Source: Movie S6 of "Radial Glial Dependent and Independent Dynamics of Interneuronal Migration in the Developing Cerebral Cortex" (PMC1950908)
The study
The authors film genetically labelled interneurons and radial glia together in slices of embryonic mouse cortex, to ask what influence, if any, radial glia have on how interneurons move through the cerebral wall.

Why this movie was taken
It is one of several examples filmed in the intermediate zone. The slice (200 µm, coronal) comes from an embryonic day 16 Dlx5/6-cre-IRES-EGFP mouse, in which only interneurons generated from the ganglionic eminence express EGFP (green). Radial glia were labelled by electroporating BLBP promoter-DsRed2 (red); only some radial glia are labelled, so unlabelled ones may be present. The red strand is a radial glial process. The arrowhead marks the interneuron of interest, which is migrating tangentially. Single panel, confocal, 20× objective. The movie covers 3.6 h in 23 frames (about 10 min apart if evenly spaced; the interval is not stated). No clock or scale bar is seen in the frames supplied.

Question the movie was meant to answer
How does the marked interneuron move and change shape over time in relation to the red radial glial process?

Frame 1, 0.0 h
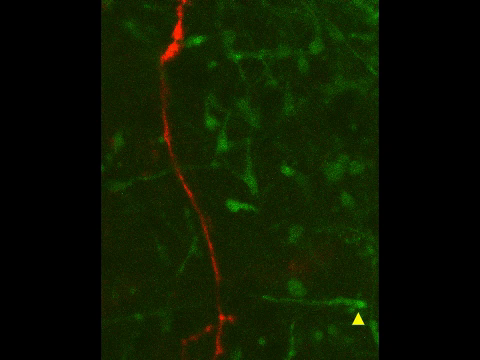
The intermediate zone of embryonic cortex is a corridor where two cell populations cross. Radial glia span the wall with long processes that guide newborn projection neurons, while interneurons born in the ganglionic eminence travel mostly tangentially, across those processes. In other studies, such interneurons extend a leading process that samples the surroundings, then pull the nucleus and soma forward in jumps driven by microtubules and actomyosin. The question here is whether a radial glial process is merely an obstacle to cross or a cue that makes an interneuron pause, branch or turn.

The marked EGFP interneuron is already polarised for tangential travel: its soma sits at the rear, by the arrowhead, and a single, nearly unbranched leading process points toward the DsRed2-labelled glial process, roughly at right angles to it. The slightly thickened tip, probably a growth cone, still falls short of the glial process by somewhat less than half the leading process's length, so no contact is visible yet. Unlabelled glia could already lie along its path. Neighbouring interneurons point in varied directions, several roughly parallel to the glial process, so tangential travel is not the only orientation here. The glial process itself is continuous, with swellings and short side branches near the interneuron's projected path.

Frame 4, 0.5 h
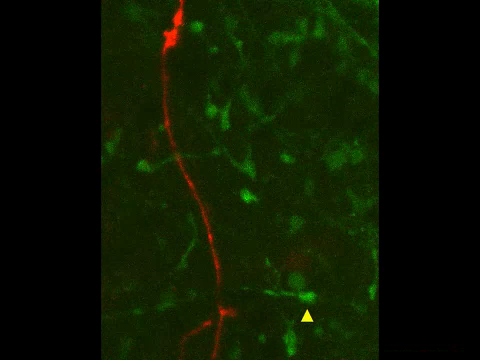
The marked interneuron has carried out a somal translocation, moving its cell body up its leading process toward the glial process. Most of the advance came in the first 20 minutes, with an elongated soma; in the last 10 the soma slowed and became compact, its rear drawn in. This fits nucleokinesis, probably microtubules pulling the nucleus forward while actomyosin contracts behind. The leading tip meanwhile advanced much less, as a faint, thin extension, so the process shortened. It has roughly halved the gap to the glial process, but contact is still not clear.

A fine side process has also appeared, growing obliquely away from the leading process to a small thickened tip. It is probably a new branch, although a neighbour's neurite could overlap here. If it is a branch, it began before visible contact with labelled glia.

Across the glial process, another interneuron moves its soma toward it behind a neurite that already spans it in projection, so the glial process is not an absolute barrier to neurites.

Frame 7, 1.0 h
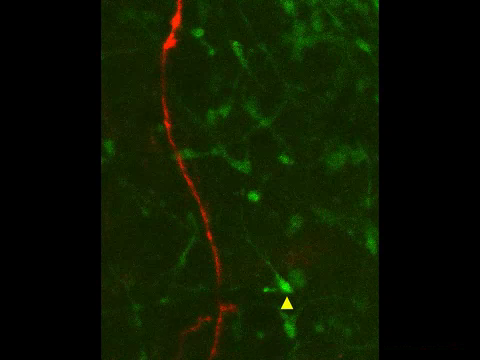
The marked interneuron is changing direction by choosing between two branches. In about the first 10 minutes its soma jumped to the branch point and tilted toward the oblique side process, then nearly stalled there. That confirms the side process as its own branch. By 1.0 h the branch is a long, straight, thin process continuous with the tapered soma, which points roughly 50° away from its original course and closer to parallel with the glial process. The old leading process has become a short stub with a thickened tip. Probably the nucleus and centrosome are aligning with the favoured branch while the other retracts.

The stub is clearly short of the labelled glial process, but a faint thread lies along the old path and overlaps the glial process, so fine contact, or an unlabelled glial cue, remains possible.

The other interneuron, meanwhile, has carried its soma across the glial process along its spanning neurite, at least in projection. Crossing is therefore possible, and turning is not compulsory.

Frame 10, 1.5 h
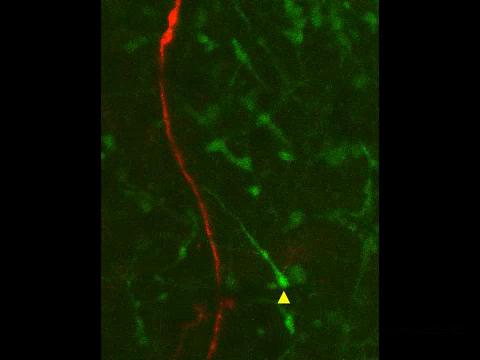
The marked interneuron is committing to the oblique branch as its new leading process while its cell body waits. The branch roughly doubles in length and grows brighter, whereas the old leading process fades and shortens to a faint remnant beside the soma. The soma shows almost no net advance once slice drift is allowed for, so exploration and nuclear movement are separated in time. A swelling has also appeared in the new process ahead of the soma. In cultured interneurons of this lineage, such a swelling receives the centrosome before the cell body moves into it (PMC7642122), so the cell is probably preparing a jump here.

By 1.5 h the thin tip bends toward the labelled glial process and appears to meet it, far along from the site the old process faced. This contact follows the branch choice, so it cannot have started the turn, though it could stabilise it. The faint thread along the old path at 1.0 h leaves an earlier contact possible, and projection leaves both unproven.

The crossing interneuron moves clear of the glial process on the near side, as expected if the glia is no lasting barrier.

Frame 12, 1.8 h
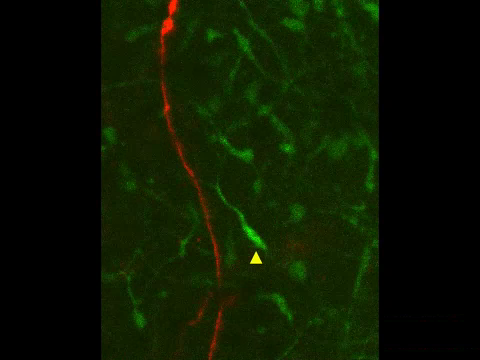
The marked interneuron has completed its turn by carrying its nucleus along the chosen branch. The soma advances steadily by two to three times its resting length, reaching the site of the earlier swelling by about 1.6 h and passing beyond it by 1.8 h. This supports the idea that the swelling prepared nucleokinesis. The old leading process is no longer visible, and the soma stretches forward with a tapered rear, probably as microtubules pull the nucleus and actomyosin squeezes from behind.

The leading tip does not advance with it, but splits. The thicker, kinked process now ends short of the labelled glial process in a small fork: one faint filament still runs to the glia, as it has in each frame since 1.5 h, and a second, equally fine branch points away from it, apparently toward a neighbouring interneuron's process ahead. Apparent glial contact therefore outlasts the nuclear jump, and the cell has opened an alternative route beside it. Overlap in depth remains possible.

Behind it, a neighbour bends its leading process toward the glial process, so nearby interneurons are not all turning the same way.

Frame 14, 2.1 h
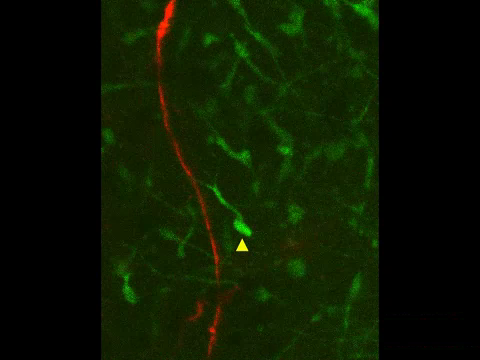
The marked interneuron finishes this nuclear jump and returns to exploring with its tip. Its soma advances by about half its length, almost all in the first 10 minutes, then stops as the tapered rear draws in and the cell body becomes compact. This is the same stretch-then-round sequence seen at 0.5 h, consistent with actomyosin contraction completing the nuclear step. The leading tip barely gains ground, so the process shortens and thickens.

The fork seen at 1.8 h persists. Its filament toward the labelled glial process brightens a little and by 2.1 h overlaps the glia, while the other fine branch still points away. The cell is probably sampling two directions at once and keeping the glial contact for more than half an hour, long enough for the glia to influence the choice, though overlap in depth remains possible.

The neighbour behind it moves its soma toward the glia as it dims. A faint neurite, possibly its own, now crosses the glial process, so others may still cross here.

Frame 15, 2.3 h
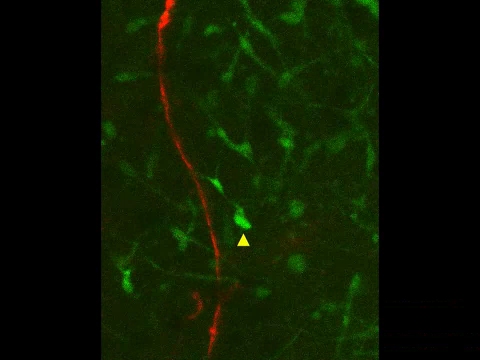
The marked interneuron holds its nucleus back while reorganising its leading process for another step. Its soma gains little once slice drift is allowed for. Meanwhile the process, evenly thick at 2.1 h, becomes a bright swelling just behind the fork, joined to the soma by a thin thread, and a small bulge forms at the front of the soma. A swelling also preceded the jump at 1.6 to 1.8 h, so the centrosome and Golgi have probably moved forward again, although part of the thin stretch could have left the focal plane.

The fork is still undecided. The filament toward the labelled glial process persists, faintly reaching it, while the other branch, pointing away from the glia, has grown brighter. Apparent contact, now lasting about 0.8 h, has therefore neither collapsed the tip nor yet selected a branch.

Across the glial process, another interneuron shifts its cell body into its own branch point, with one neurite pointing toward the glia.

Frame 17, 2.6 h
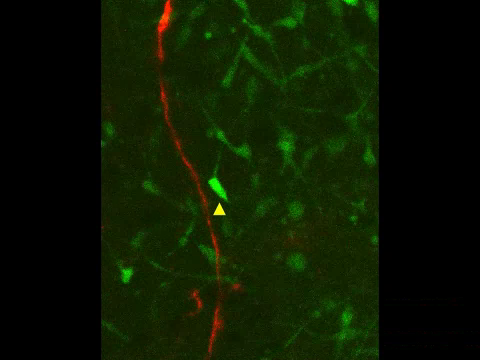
The marked interneuron makes another nuclear jump and resolves its fork in favour of the branch that does not touch the labelled glial process. Its soma advances by nearly two cell lengths, about three quarters of it in the first 10 minutes, and its front reaches the site of the former swelling at the fork. This repeats the swelling-then-jump sequence, so the nucleus has probably caught up with the centrosome and Golgi again. The glia-directed filament persists at 2.5 h, about an hour after it first appeared to reach the glia, but is no longer clearly visible at 2.6 h, leaving a blunt, broad soma front. The other branch survives, thickens and meets a neighbouring interneuron's process ahead, diverging from the glia.

The jump brings the soma closest to the glia just as the filament goes. Apparent contact thus did not anchor the cell. It may have favoured withdrawal, or the neighbour may have favoured the surviving branch, but this one sequence cannot separate either from ordinary branch pruning.

Across the glial process, the interneuron at its branch point moves its soma down the glia-directed neurite until it abuts the glia in projection, the opposite choice beside the same process.

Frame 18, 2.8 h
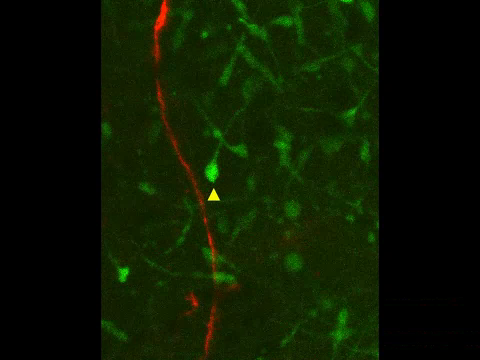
The marked interneuron completes this nuclear jump and straightens onto the surviving branch. Allowing for slice drift, its soma advances by about two-thirds of its length and changes from a slanted wedge with a tapered rear to a compact teardrop aligned with the leading process. This repeats the stretch-then-round sequence, consistent with actomyosin contraction at the rear completing the step.

The leading process still runs to the process of the neighbouring interneuron ahead. A faint thread continues beyond it, away from the labelled glia, but could belong to another cell. The glia-directed filament does not return and the soma comes no closer to the glia, so the cell is turning away without having crossed, whether through repulsion, contact with the neighbour or ordinary pruning.

Further along the glia, the interneuron that abutted it now overlaps it, with a neurite visible on the far side. Nearby, a soma brightens against the glia, within a neurite already spanning it, having probably moved in or come into focus. Crossing therefore remains an option for other cells here.

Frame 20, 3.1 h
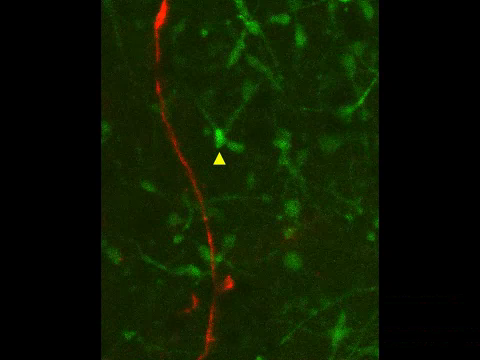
The marked interneuron makes another nuclear jump, again away from the labelled glial process. Its soma advances by more than one length in the first 10 minutes and roughly half a length in the next, reaching the bright knot that lay ahead of it at 2.8 h. That knot is more likely a swelling of the adjacent interneuron than this cell's own pre-jump swelling, because it has stayed in place on that neighbour's process, at similar brightness, since about 1.8 h. Two thin neurites now diverge from the knot, one toward the glia and one away. The first continues the neighbour's process and the second continues the line of the marked cell's leading process, so this is probably a crossing of two cells rather than a new choice point, although their overlap leaves it uncertain. The marked cell's gap from the glia has roughly doubled.

Meanwhile, the interneuron at the lower crossing site carries its soma through the glial process along its spanning neurite, overlapping it midway and lying clear on the far side by 3.1 h, at least in projection. Close by, another soma stays against the glia while a swelling, or a second cell body, becomes distinct on the opposite side. Neighbours thus respond differently to the same glial process.

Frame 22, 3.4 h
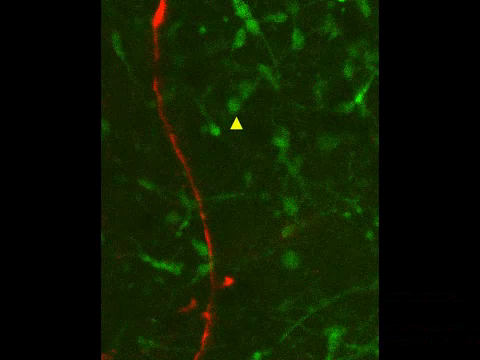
The arrowheaded interneuron makes another nuclear jump, along the neurite leading away from the labelled glial process. The soma covers about one and a half lengths in the first 10 minutes, stretched along its path, then nearly stalls and rounds up against a dimmer cell body, or possibly its own swelling, ahead. It is much dimmer than the marked cell was before it met its neighbour, perhaps by moving deeper. At the same time the adjacent interneuron's soma leaves its place, and a brighter soma now sits at the crossing point beneath the glia-directed neurite. The simplest reading is that each cell advanced along its own process. The alternative is that the marked cell stayed at the crossing point and the dimmer neighbour jumped ahead, and brightness alone would favour it. Identity therefore rests on the authors' arrowhead and on continuity of the paths.

At the lower crossing site, the profile opposite the stationary soma proves to be a separate interneuron: it overlaps the glia at 3.3 h and emerges on the far side by 3.4 h, while that soma stays put. The earlier crosser continues away along its neurite. Labelled glia therefore does not block others, and on the arrowhead's identification it does not capture the marked cell.

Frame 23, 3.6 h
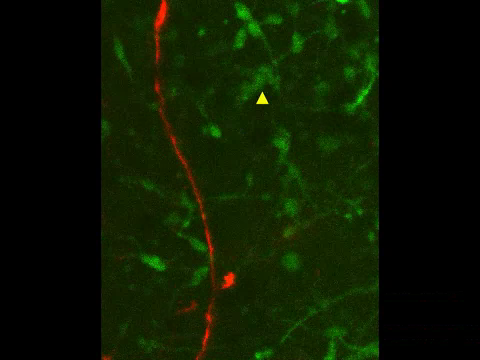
The marked interneuron makes one more nuclear advance, again away from the labelled glial process. The compact soma seen at 3.4 h has left its position, and the arrowhead now marks a dim, elongated profile about two soma lengths farther on. This profile merges with the dimmer body ahead, so that body may have been the cell's own pre-jump swelling, but overlap with the next interneuron leaves the exact soma boundary uncertain. Dimming suggests movement deeper or out of focus.

At the lower crossing site, the latest crosser moves clear of the glia, while the soma above it extends a thin neurite away from the glia. The earlier crosser draws in its rear and becomes compact farther along its path.

Overall, the marked cell approached the glia, turned through successive branch choices by well over 90°, and left without crossing. Neighbours crossed the same process, so it is neither a barrier nor a fixed track; whether it caused the turn remains unproven.

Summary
Interneurons steer by extending and pruning leading-process branches, then carry the nucleus along the chosen one in jumps. In other studies, microtubules pulling in front and actomyosin contracting behind drive those jumps (PMC7642122). At 0.0 h the marked interneuron pointed tangentially toward the DsRed2-labelled glial process. Its soma advanced by 0.5 h, and an oblique side branch appeared. By 1.0 h it favoured that branch, and by 1.5 h the old leading process had nearly gone and the new tip apparently reached the glia. The nucleus followed by 1.8 h, when the tip was already forked: one filament kept its apparent glial contact until 2.5 h, about an hour in all, while the other branch pointed away toward a neighbouring interneuron. By 2.6 h the glial filament was no longer clear, and the soma, now at its closest to the glia, lay at the base of the surviving branch. From 2.8 to 3.6 h the arrowheaded cell jumped away without crossing, dimming as it probably moved deeper. Its heading had turned by well over 90°. Its identity is less secure after 3.1 h, when it overlapped a neighbour. Other interneurons crossed the same glial process in projection, in both directions, around 0.5–1.5 h and 2.8–3.6 h.

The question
The movie answers clearly how the cell moves and changes shape up to about 3.1 h, but only partly what the glia does to it. The interneuron approaches tangentially (0.0 h), turns obliquely by switching branches (0.5–1.8 h), keeps apparent contact through a fine process (1.5–2.5 h), then reorients and leaves on the side it came from (2.6–3.6 h). Its soma is not seen to cross the labelled process. The side branch appeared before clear contact with labelled glia, so that contact is unlikely to have started the first turn, although a faint thread overlapped the glia by 1.0 h. The second turn followed prolonged apparent contact, which fits glial influence but also ordinary branch pruning or attraction to the neighbour that the surviving branch met. Unlabelled glia and overlap in depth remain possible.

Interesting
1. A swelling forms ahead of the soma before two jumps (1.5 and 2.3 h), and the soma then reaches it. In culture such swellings receive the centrosome before the cell body moves in (PMC7642122), so these probably do too. I am fairly sure of the sequence, less so of the contents. Labelling centrosome and Golgi and filming faster, with and without blebbistatin, would test this.

2. At least two interneurons cross to the far side at nearly the same place (2.8–3.6 h), while the marked cell turns away elsewhere along the same glial process. This could reflect a local path, neighbour-following or different receptors. Confidence is moderate, since crossing is seen only in projection. Three-dimensional imaging with all glia labelled, then removal of a leading cell, would test it.

3. One glial side extension near the crossing site fades almost completely by 2.3 h, returns by 3.1 h and is a compact, bright mass by 3.6 h, while the main process keeps similar brightness. This could be remodelling in response to passing cells, damage or a focal change. Confidence is low. Membrane-labelled glia, imaged in depth and related to interneuron contacts, would separate these.

